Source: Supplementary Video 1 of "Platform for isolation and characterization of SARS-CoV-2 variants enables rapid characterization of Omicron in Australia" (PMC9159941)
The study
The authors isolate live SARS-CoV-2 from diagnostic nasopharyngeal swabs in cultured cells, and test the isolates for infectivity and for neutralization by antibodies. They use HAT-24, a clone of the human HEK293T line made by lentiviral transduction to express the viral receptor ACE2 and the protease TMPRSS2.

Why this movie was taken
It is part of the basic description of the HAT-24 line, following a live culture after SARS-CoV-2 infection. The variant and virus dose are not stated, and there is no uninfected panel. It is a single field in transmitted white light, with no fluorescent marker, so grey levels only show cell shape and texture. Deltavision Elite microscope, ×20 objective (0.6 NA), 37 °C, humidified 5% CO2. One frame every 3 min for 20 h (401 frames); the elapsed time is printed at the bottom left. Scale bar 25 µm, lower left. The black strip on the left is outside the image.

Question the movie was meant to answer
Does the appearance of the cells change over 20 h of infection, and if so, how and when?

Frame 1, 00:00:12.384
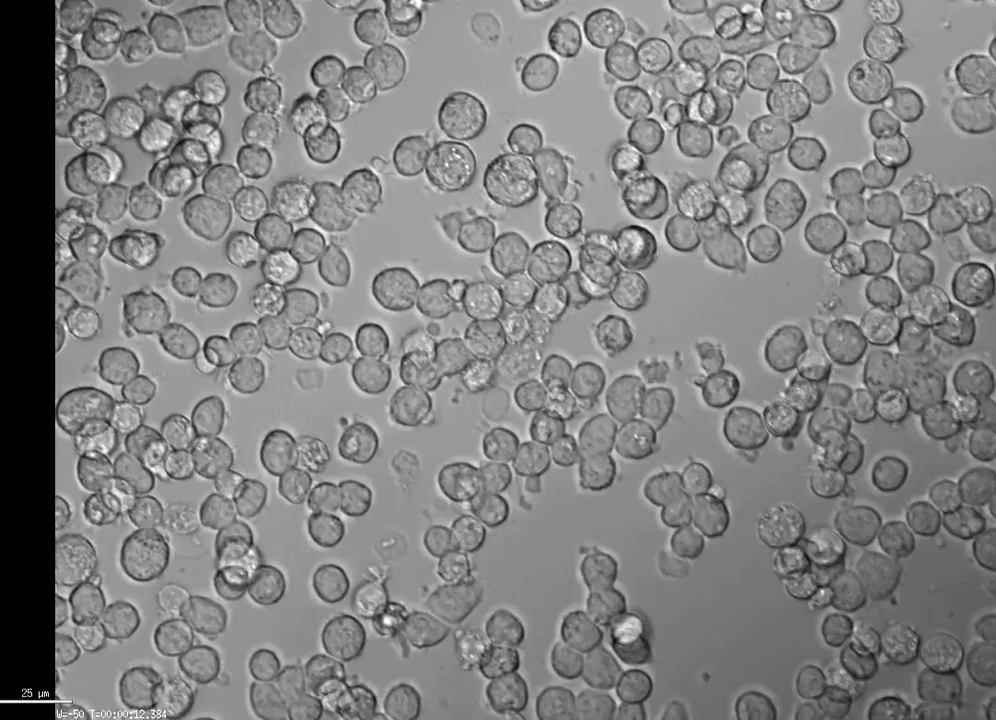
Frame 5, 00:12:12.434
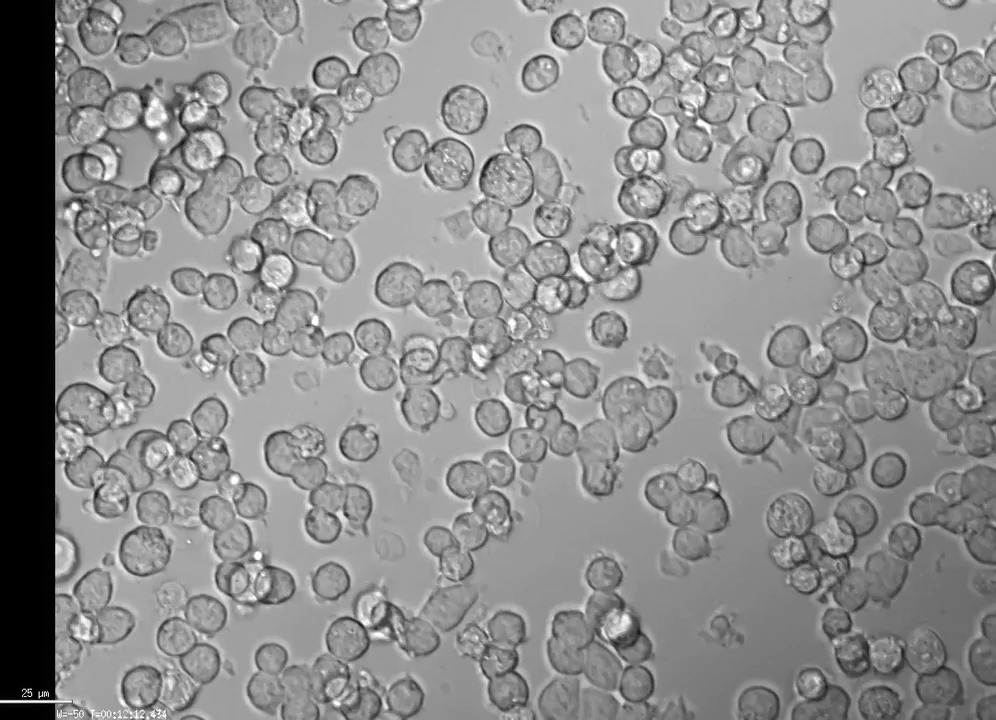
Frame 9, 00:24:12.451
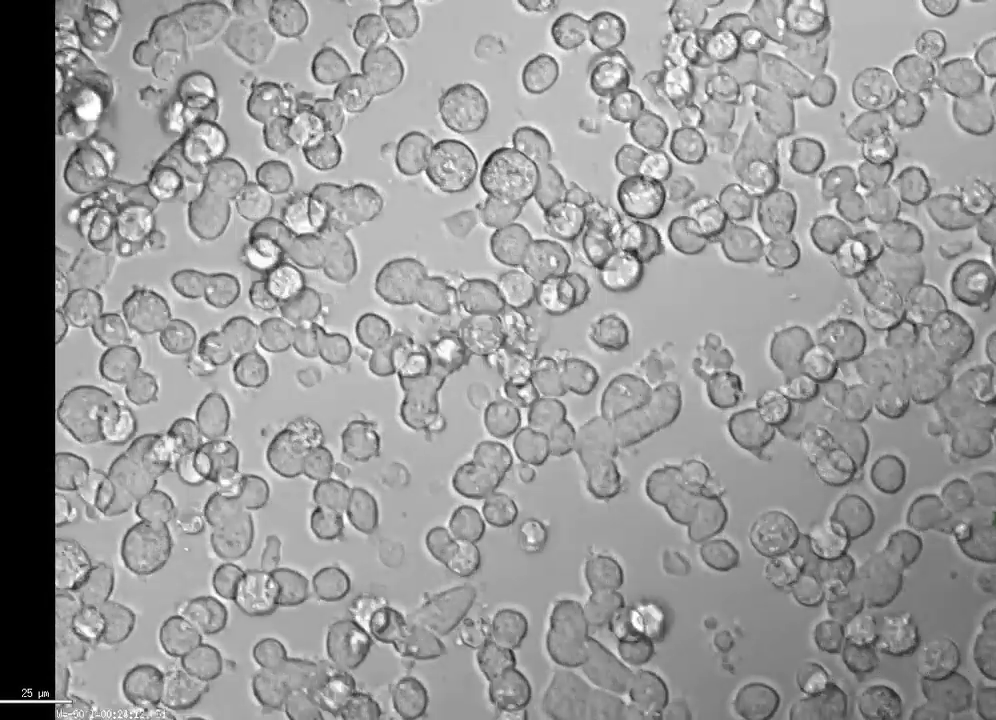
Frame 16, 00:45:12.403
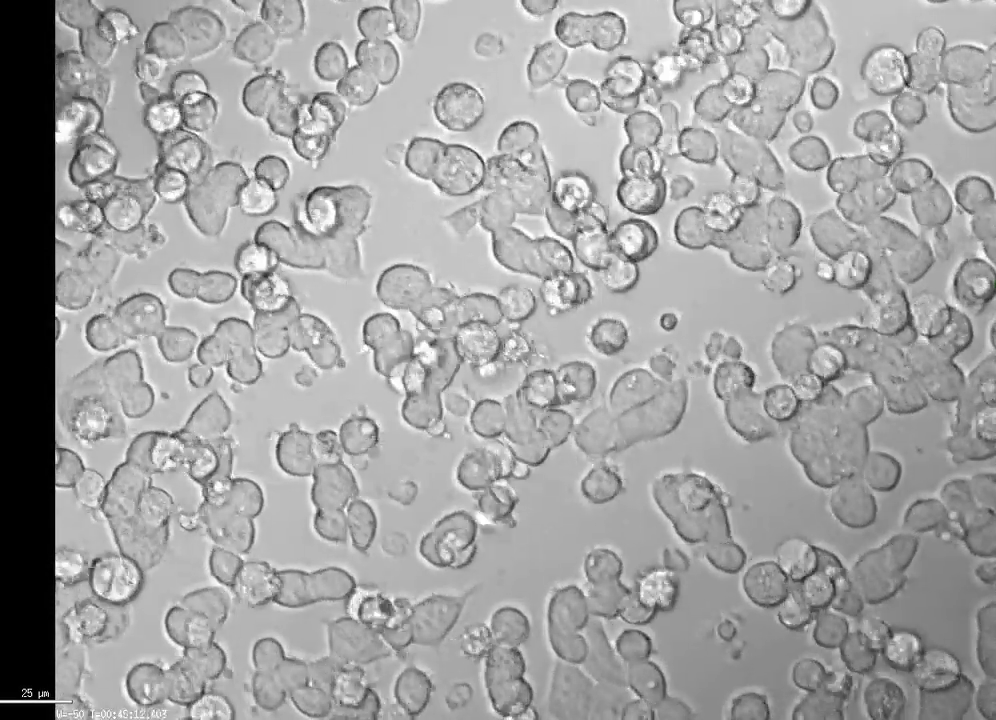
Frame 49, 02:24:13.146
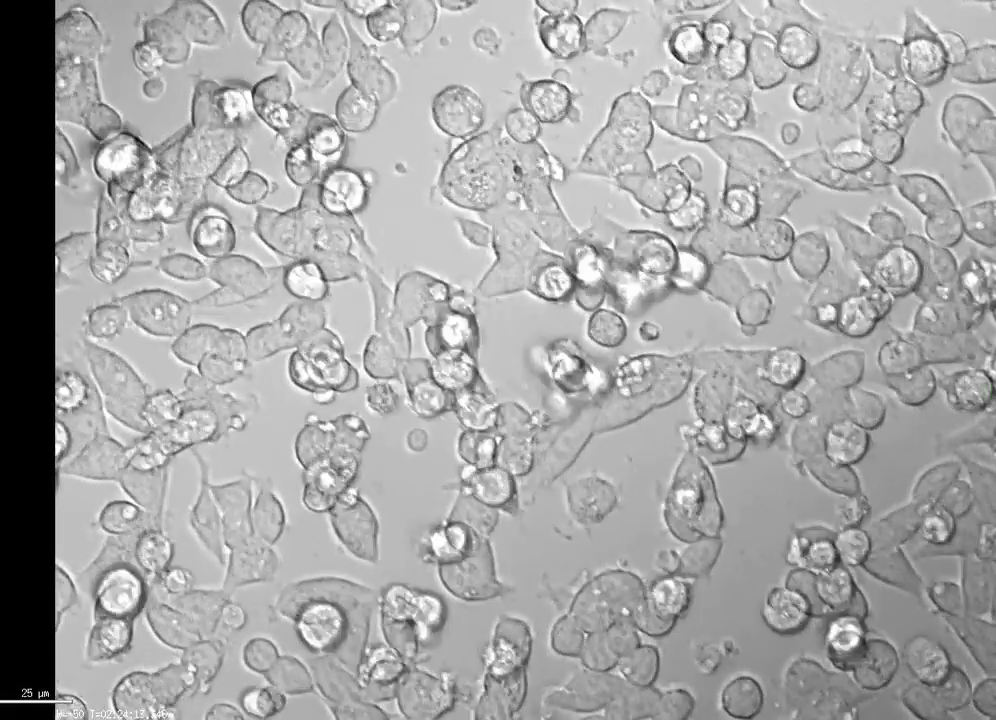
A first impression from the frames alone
A knobbly, 'dying-looking' cell appears to hold one spot for about 16 h while its neighbours fuse around it. Frames: nearly every sampled panel from the start to about frame 332 shows a coarse, knobbly round body in almost the same place, even as the surrounding cells spread, form granular sheets and contract. It does not obviously shrink, burst, flatten or lose its outline into the sheet. Knowledge: ordinary apoptotic blebbing is usually a much shorter phase before rounding off or secondary lysis. Inference: it may be a dead cell fixed to the dish since seeding, or a live, persistently blebbing cell that resists fusion. Either reading matters: blebbing then cannot be scored as a viral effect, or a fusion-refractory state exists. Identity across panels is inferred from position.

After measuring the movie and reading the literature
A small cell seems to bleb for 17 hours
One small knobbly body keeps changing its surface for about 17.5 hours from the first frame, wandering over its neighbours while they fuse around it, so it is not a dead cell stuck to the dish, although whether it is truly alive could not be tested.

What could not be tested comes first: there is no viability, nuclear, ACE2 or viral marker and no uninfected movie, so life, cause and resistance to fusion stay open. The finding rests on one body.

The first reader saw a knobbly body near the bottom centre in almost every panel and asked whether it was a corpse stuck to the dish or a live cell that resists fusion. Followed at full frame rate, it is very probably one object from frame 1 to about frame 352, some 17.5 h. Two links are weaker: frame 27, when it rises onto its neighbours, and frames 161-210, when a second granular body sits beside it. It does not hold one spot: it roams over about 70 x 95 px, roughly 25 x 33 um on an approximate scale, and rides on top of the sheet.

It is not a fixed corpse. Its aligned surface pattern correlates only 0.63-0.64 from one frame to the next, even with a wide search over shift and rotation, against 0.99 for a fixed fleck. The number alone does not prove blebbing. My first smooth-cell control gave 0.83-0.87, but seven more round cells gave 0.71-0.88 with overlapping quartiles, and unrelated times of the body itself reach 0.57. The case for blebbing is therefore mainly visual: lobes appear and vanish at the outline within minutes, throughout the track. Tumbling may contribute.

It is not unique. A second knobbly body is followed for about 6.8 h and a third for the last 4 h; one of three spans the whole period.

The practical half of the reader's interpretation is supported for this one body: it is knobbly in the first frame, before visible sheet fusion, so its blebbing cannot be scored as a visible viral effect. A fusion-refractory state is not established. A rounded body on top of a sheet has little contact, and it disappears exactly where two syncytia meet at frames 352-357, where being covered and being absorbed look alike.

The source paper describes the video only as cytopathic effect accumulating after 8 h; the passages, figures and supplements examined do not mention such bodies. Blebbing after plating is known, lasting about an hour in the closest study. Blebbisomes match size, motion and persistence, but no nucleus test is possible here. What is left as new is a duration, in one body.

Verdict: a real, long-lived, moving, probably blebbing body; a new example of known behaviour, of modest interest.

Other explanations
1. Slow or arrested apoptosis with prolonged blebbing (about 17%). For: bright coarse lobes; in hESC, bright blebs were the apoptotic ones. Against: no clear fragmentation or lysis in 17 h.
2. Blebbisome, a nucleus-free blebbing vesicle (about 10%). For: average about 10 um, up to 20 um, motile, active up to 72 h; size here about 12 um. Against: nucleus untested, no parent release seen, also the size of a small whole cell.
3. Different bodies handed over at weak links (about 8%). For: neighbour body at 161-210, lift-off at 27. Against: frame-level views keep both bodies separate and the brighter one continues.
4. Dead body passively pushed and tumbling (about 5%). For: it moves with the sheet, and tumbling lowers aligned correlation. Against: outline lobes change in 3 min. A corpse FIXED to the dish is refuted by its roaming and by the fleck control (0.99).
5. Fusion-refractory state: could accompany any of these, not exclusive. For: 1 of 1 body stayed outside syncytia for about 17 h. Against: it sits on top with little contact, ACE2 and infection status unknown, other single cells are also unfused, and it vanishes where two syncytia meet. Not shown.

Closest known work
Nearest: PMC6414319 (opened by passages). Same: blebbing right after plating, 3-min time-lapse. Differs: about one hour versus about 17.5 h, stem cells and three other cell types, no virus.
PMC11906356 (opened by passages) and PMC12540046 (opened in full): blebbisomes, 10-20 um, motile, continuously blebbing, DIC videos up to 25 h, activity up to 72 h. Same: size, motion, persistence. Differs: nucleus-free there, untested here; HEK not found in the passages read.
PMC3443220 (opened by passages): ROCK-dependent blebbing in HEK293 expressing NK1R; differs: agonist-induced.
PMC8384103 (not opened, listing): pyroptosis of spike/ACE2 syncytia.
LEFT AS NEW: only the duration in one HAT-24 body within an infected, fusing culture.

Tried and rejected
First energy-peak tracker drifted and was discarded; path tracker slipped onto a bright bead at 304-334 and was replaced there by hand anchors. Automatic diameter saturated at the mask, and texture energy did not separate the body from crowded field (69 of 342 frames below the field's 90th percentile); neither is used. Turnover with 9-px radius barely discriminates (0.73 versus 0.68 null). The wide search raised the null from 0.49 to 0.57. The single-smooth-cell comparison and its p value were withdrawn after seven more round cells gave 0.71-0.88. The ghost-like body (0.76) was changing itself, so not an inert control. The third body scored 0.48 but its track was seeded by eye. Literature searches for blebbing of similar length in HEK or infected cultures gave only the papers named.

